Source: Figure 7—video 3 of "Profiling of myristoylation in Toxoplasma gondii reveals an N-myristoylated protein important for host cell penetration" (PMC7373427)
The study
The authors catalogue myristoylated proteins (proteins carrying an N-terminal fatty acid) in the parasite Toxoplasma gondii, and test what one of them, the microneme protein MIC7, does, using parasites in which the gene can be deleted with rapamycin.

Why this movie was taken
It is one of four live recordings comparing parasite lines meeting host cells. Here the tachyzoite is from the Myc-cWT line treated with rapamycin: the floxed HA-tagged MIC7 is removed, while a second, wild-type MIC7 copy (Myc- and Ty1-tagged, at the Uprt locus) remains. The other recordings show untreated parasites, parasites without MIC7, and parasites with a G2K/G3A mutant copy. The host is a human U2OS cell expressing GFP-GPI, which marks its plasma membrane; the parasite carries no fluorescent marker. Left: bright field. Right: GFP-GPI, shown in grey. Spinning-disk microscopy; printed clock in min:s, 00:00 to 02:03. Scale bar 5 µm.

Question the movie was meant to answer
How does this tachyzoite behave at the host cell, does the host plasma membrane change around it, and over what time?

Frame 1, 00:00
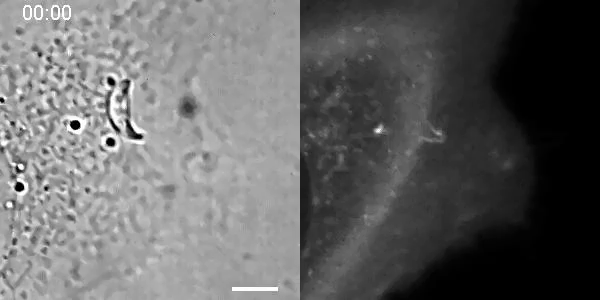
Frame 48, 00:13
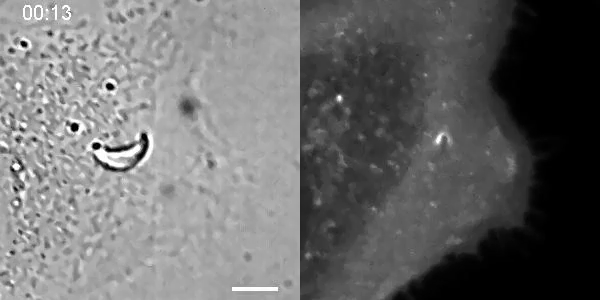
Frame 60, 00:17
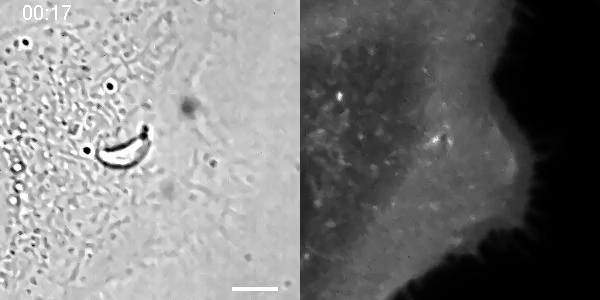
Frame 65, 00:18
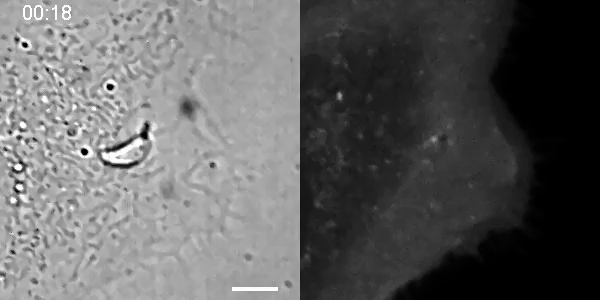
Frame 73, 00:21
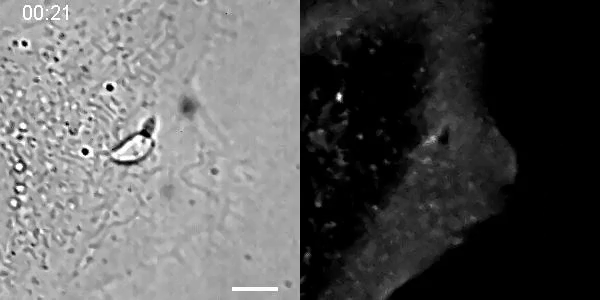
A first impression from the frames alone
The parasite turns one way before entry, then reverses and slowly returns close to its original heading. Seen in frames: the rear-to-tip axis turns in one direction from 00:00 to about 00:22 (well over 90 degrees). It then reverses as the vacuole forms and turns back through the rest of the movie, fast to 00:40, slower to about 01:05, then in small steps. The final heading is within a few tens of degrees of the heading at 00:00. The notes describe the separate turns but not the sign reversal or the overall slowing return. Inference: a slowing return is what stored elastic strain in host cortex or in a twisted membrane neck would give, with the motor winding it up and release after entry letting it relax. Active parasite rotation, host cortical flow or deflection by the stiff margin could give a similar curve.

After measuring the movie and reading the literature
Invading parasite turns, reverses, then slowly settles
A Toxoplasma parasite swings one way while gliding onto a cell and the other way as it enters, and its banana-shaped bend changes side at about the same time; this resembles the published roll of entering parasites, and the near return to its first heading did not repeat in the one other entry available.

A Toxoplasma tachyzoite is a curved cell. In this entry it swings one way as it arrives on the host and the other way as it goes in. The first reader proposed that the motor winds up an elastic host cortex or membrane neck, which then unwinds. The turns are real; that cause is not supported and was never tested.

The rear-to-tip line turns counter-clockwise from -73 to +46 degrees in about 24 s. The membrane ring then turns clockwise from +52 to -67 degrees by 124 s. Bright field and GFP agree on the reversal. Turning slows overall but almost stops from about 66 to 102 s and then resumes, and a stepped line beats an exponential.

The close return is probably chance. The parasite was already turning at frame 1; starting the movie 3.5 s later would change the mismatch from 6 to 31 degrees. Video 1, the only other complete entry, ends nearly opposite to where it started (+79 to -105 degrees). Return: 0 of 1. Videos 2 and 4 are failed entries.

The body's bend changes side at about the time turning reverses, in 2 of 2 entries. Here it goes from concave left through straight at 26-29 s to concave right. Video 1 shows a weak flip to the right during entry and a clear flip back. This matches PMC4316648, which reported a change in curvature orientation with the screw-like motion, and a second rotation, across 174 entries, and the 180-degree roll of helical gliding in PMC3906025.

One result limits this reading. Turning reverses 2-4 s before the bend does in this movie, and about 4 s before in video 1. The flip therefore accompanies the reversal but cannot be called its trigger; bending could follow turning. Straightened images gave no landmark to prove a roll. I put the roll account at about 60%.

The host may also act. The tip meets the inner lamella margin at 30-36 s, and the vacuole ends nearly parallel to it (-67 against -69 degrees). In video 1 the second reversal happens with the tip 4.4-4.9 um from the bright border, so margin contact is not needed there.

The source paper scores invasion success and times, not heading. What remains new is small: slow, stepwise turning of the enclosed parasite in two cells, cause unknown. Following a marked off-axis landmark, with motor inhibition just after closure, would separate roll, residual motor activity and host flow.

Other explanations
1. Elastic recoil of strained cortex or twisted neck as main cause (about 7%). For: overall slowing; final heading near frame 1. Against: stepwise with plateau then renewed turning; return 0 of 1 elsewhere (video 1 starts +79, ends -105 deg); reversal begins during entry; much of the first turn is gliding before the body enters; the centroid moves 1.7 um at 46-60 s and 0.8 um at 60-76 s. Strain was not measured, so a small elastic share is not excluded.
2. Deflection and alignment by the lamella margin (main cause about 20%; contributor in this cell about 50%). For: the tip reaches the bright inner margin at about 30-36 s, when turning is fast; the inner step runs -63 to -72 deg and the final axis -61 to -67 deg. It would also explain turning before bending. Against: turning starts at 24 s, before visible contact; in video 1 the tip is 4.4-4.9 um from the bright border at its second reversal.
3. Host cortical or cytoplasmic flow (main cause about 10%; late tail about 30%). The inner margin step varies by about 9 deg while the vacuole turns over 90 deg, but flow was not measured.
4. Artefact (<2%): repeated frames and GFP scaling jumps exist, but both channels show the reversal and a dark spot stays fixed by eye.

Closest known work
Nearest, opened: PMC4316648. Apex tracked in 174 Toxoplasma entries; a shift in body-curvature orientation with the screw-like motion, and a second rotation of varying size at the end, with static and capped junctions. Same: bend and turning change during entry, later rotation. Differs: it follows the entry, not vacuole angle for two minutes, and the passages read do not test a return to heading. Left as new here: only the slow stepwise tail, in 2 entries.
PMC3906025 (opened at search words): CCW circular gliding and helical gliding as a clockwise arc with 180 deg roll; gliding, not entry.
PMC5101828 (opened at search words): host membrane folds rotate motor-deficient parasites; failed entries.
PMC7340009 (opened): no match.
Pavlou et al. 2018, cited by the source paper: twisting at vacuole closure recalled from memory; not found, not opened.

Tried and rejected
Exponential fits: worse than a stepped line; a second exponential adds nothing (AIC 149.9 v 150.8). Bend flip as the trigger of the reversal: rejected as stated, because turning reverses first in 2 of 2 entries. Landmark test for roll: no landmark could be followed. Frame 1 as reference heading: rejected, the cell was already turning. Leaking ring contours dropped. Searches on red-cell invasion, post-entry rotation and host actin gave nothing closer than PMC4316648.

